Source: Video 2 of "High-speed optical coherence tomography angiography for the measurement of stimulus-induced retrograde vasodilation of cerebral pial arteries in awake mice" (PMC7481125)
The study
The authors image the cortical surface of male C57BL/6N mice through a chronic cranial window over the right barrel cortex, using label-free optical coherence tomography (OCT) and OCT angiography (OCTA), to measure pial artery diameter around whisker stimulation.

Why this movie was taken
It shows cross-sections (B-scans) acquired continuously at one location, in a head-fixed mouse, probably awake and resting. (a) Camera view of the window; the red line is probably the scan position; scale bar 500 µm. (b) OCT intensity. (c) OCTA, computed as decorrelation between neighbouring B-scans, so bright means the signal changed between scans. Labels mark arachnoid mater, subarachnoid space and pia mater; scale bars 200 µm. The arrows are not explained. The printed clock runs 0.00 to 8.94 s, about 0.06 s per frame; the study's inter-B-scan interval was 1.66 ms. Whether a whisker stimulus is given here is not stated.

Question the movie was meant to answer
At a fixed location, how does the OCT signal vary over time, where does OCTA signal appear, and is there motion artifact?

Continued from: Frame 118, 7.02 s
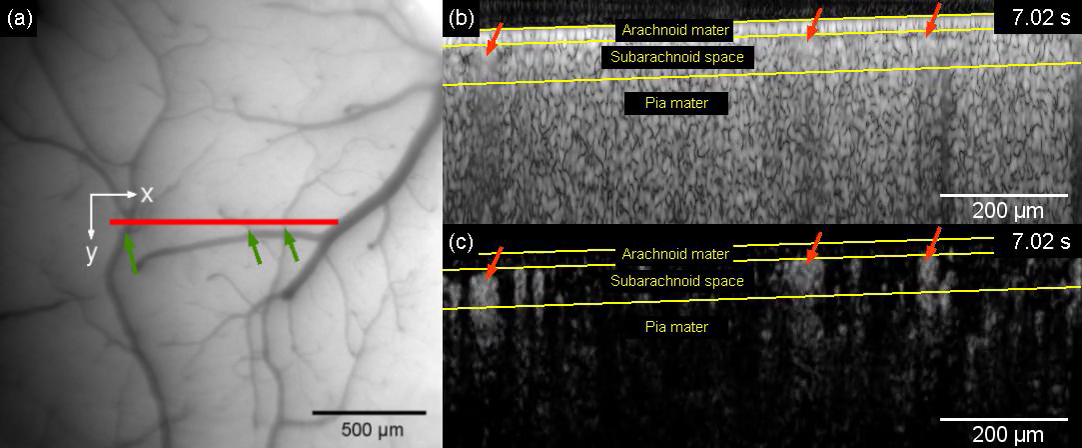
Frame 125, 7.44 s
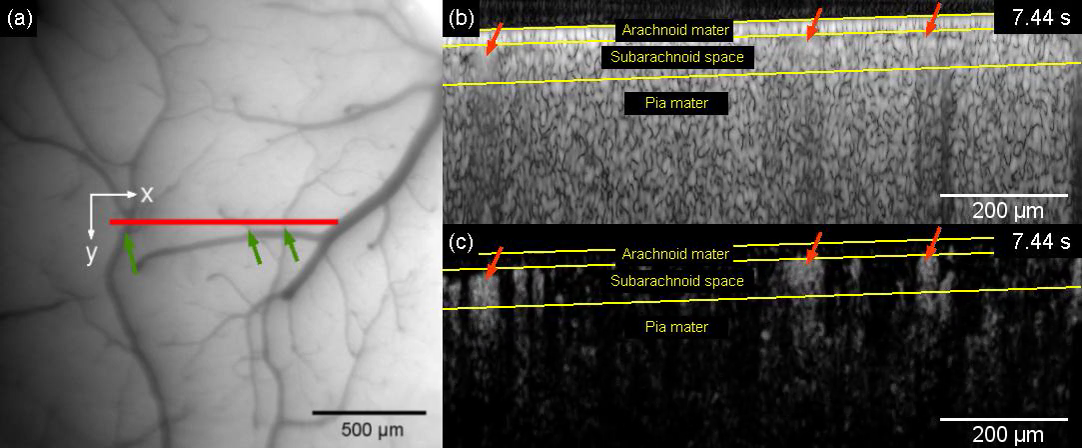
The pial vessels keep carrying blood through 7.44 s, probably another four heartbeats, but two of them change together from about 7.2 s. At the left arrow, decorrelation widens again from about 42 to 43.5 µm as its outer side brightens, and at the right arrow the gap between the main strand and its companion starts to fill. The tissue speckle shifts part of the way back toward its starting pattern at about the same time. That coincidence favours a slight return of the brain through the section over a dilation, although relaxing smooth muscle cannot be excluded. The main strand's upper part keeps a rounded outline roughly 30 µm wide, as a small vessel cut across would. At 7.44 s the companion slants toward it near the pia, as a neighbouring or joining vessel could, but so could a speckle-split signal.

Beyond the right vessel, the signal below the pia keeps its corner shape, a short bar with a descending leg, dimmer by 7.44 s. It may be a bent microvessel or scattered light shaped by stationary speckle. The dark arachnoid shows no fast motion.

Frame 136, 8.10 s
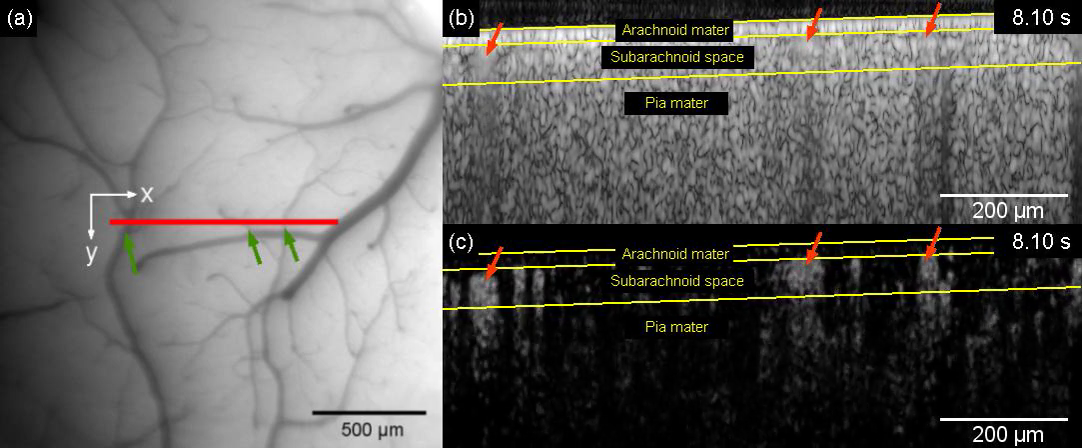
The pial vessels keep carrying blood through 8.10 s, about four fifths of a 0.1 Hz cycle. The left vessel's decorrelation has regained about half to two thirds of its earlier narrowing, at about 44 µm, and the middle vessel and the streak beside it keep their places. At the right arrow, the gap between main strand and companion is more filled than at any time before, between nearly fixed outer edges. Joining vessels brought into the section by a slight drift could explain this, and so could extra scattered light; it is not a clear dilation.

Beyond the right vessel, the corner below the pia stays in place, clearest at 7.86 s with a long descending leg and still recognisable at 8.10 s. In awake mice, capillary red cells average about 0.7 mm/s (PMC6636997), so one would travel only about 1 µm between neighbouring B-scans. A capillary should therefore decorrelate weakly and unevenly, as this signal does, but scattered light shaped by stationary speckle remains possible. The nearly dark arachnoid again shows no fast motion.

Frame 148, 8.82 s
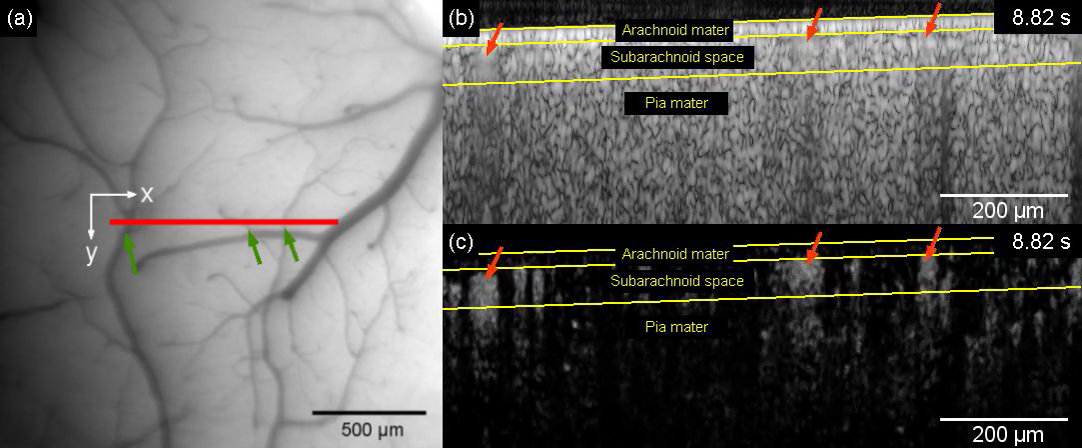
The pial vessels keep carrying blood through 8.82 s, nearly a full 0.1 Hz cycle. The left vessel's decorrelation holds at about 43 to 44 µm, still slightly narrower than at the start. At the right arrow, signal around the pia strengthens around 8.64 to 8.76 s and drops at 8.82 s between the same outer edges, so this is flicker as red cells rearrange. The gap between the two strands, which had filled, slowly darkens again but is not yet back to its earlier level.

The intensity image helps with the deeper companion: the persistent dark column lies more beneath it than beneath the main strand. Red cells scatter and absorb light, so this modestly favours a real blood-filled vessel over a speckle-split signal, although one wider vessel could cast the same shadow.

Beyond the right vessel, the bar or corner below the pia recurs through 8.70 s and is fragmentary at 8.82 s, leaving its source unresolved. The nearly dark arachnoid shows no fast motion, so the OCTA signal mainly reports moving blood.

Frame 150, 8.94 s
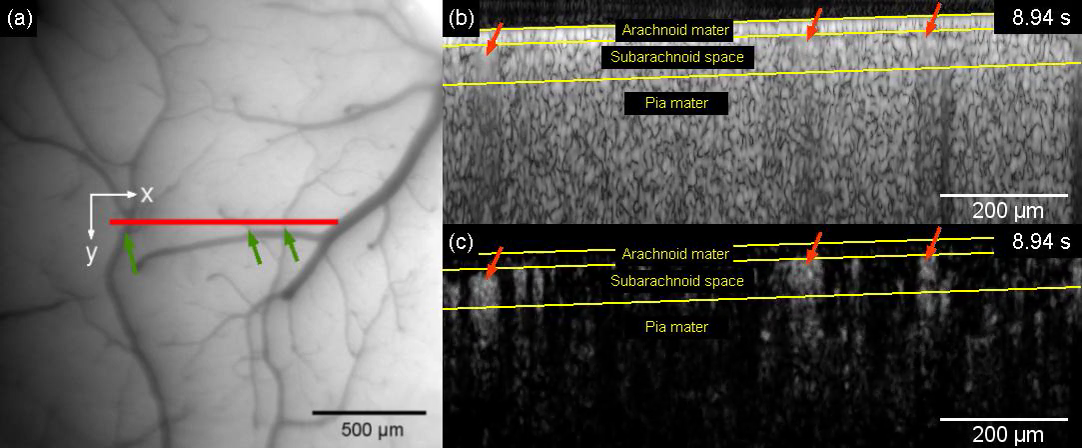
The pial vessels keep carrying blood to the end of the recording at 8.94 s, with no obvious vasomotor event. The left vessel's decorrelation ends near 43 µm, about 2 µm narrower than at the start; slow arterial tone or a slight drift of the section could each explain so small a change. At the right arrow, the main strand and its deeper companion are split by a gap at 8.94 s, as two neighbouring vessels would be, but a speckle-split signal is not excluded.

Beyond the right vessel, the corner below the pia is plain again at 8.94 s, with its bar and descending leg. The compact grain beside the middle vessel also flashes, at the same spot as near 2.34 s. Recurrence in place suits microvessels with uneven red cell passage, but stationary speckle shaping scattered light remains possible. The arachnoid stays nearly dark in OCTA, so decorrelation mainly reports moving blood rather than a moving brain.

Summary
Pial vessels in the subarachnoid space carry blood over the barrel cortex, and the arteries among them feed arterioles that enter it. Smooth muscle sets arterial diameter; in other work, neural activity triggers dilation that spreads upstream to the pial arteries. OCTA detects the blood because moving red cells rearrange scattered light within milliseconds.

From 0.00 to 8.94 s, decorrelation at the three arrows flickered between nearly fixed side edges. The flicker was brief and independent between vessels: the right vessel, dim at 0.72 s, was bright again at 0.78 s. This fits reshuffling red cells rather than lasting flow changes. The middle vessel showed no width trend. The left vessel narrowed slowly from about 45 to 42 µm by 6 to 7 s, then partly recovered from about 7.2 s, when the gap between the two strands at the right arrow also began to fill. Tissue speckle changed over the same period, so a slight drift of the section may explain both. None of the vessels was identified as artery or vein. Below the pia, a corner-shaped signal beyond the right vessel kept its place throughout; it is either a microvessel or scattered light.

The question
The movie answers it partly. OCT intensity looks nearly constant, including the dark columns beneath vessels, but the tissue speckle slowly changes: its correlation with the start falls to about 0.8 by 6.5 s and rises slightly after 7.2 s. OCTA signal appears mainly at vessels in the subarachnoid space and in tails beneath them, and it flickers in place; 0.00, 2.34 and 7.02 s show this well. There is no fast motion artifact: the arachnoid stays nearly dark in OCTA, no frame brightens throughout, and movement within the plane stays below about 0.3 µm. Slow drift through the plane is likely, and OCTA between neighbouring B-scans cannot show it. Blood in the left vessel looks smooth in single intensity frames, so each displayed frame probably averages many B-scans, which could hide brief motion and most of the heartbeat. The depth of the vessels is unclear because the tails obscure their lower walls.

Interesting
1. The left vessel narrows by about 7% and partly recovers. This could be a slow change in arterial tone, or drift of the section near a point where vessels join, since the tissue speckle changes with similar timing. Confidence in the width change is moderate and in a tone change low; longer recordings with parallel sections would separate them.

2. The right arrow may mark two vessels. A main strand and a deeper companion recur in place, usually with a dark gap between them, and the dark column lies more beneath the companion. They could be neighbours or a branch point. Confidence is low to moderate; closely spaced parallel sections or two-photon angiography would test it.

3. A bent microvessel may lie below the pia beyond the right vessel. Its corner shape is the same in every second of the recording, with flicker along it, as uneven red cell passage could produce. Stationary speckle could shape scattered light similarly: ordinary deep tissue also keeps a fixed OCTA texture. Confidence is low; two-photon imaging of labelled plasma could locate a vessel there.

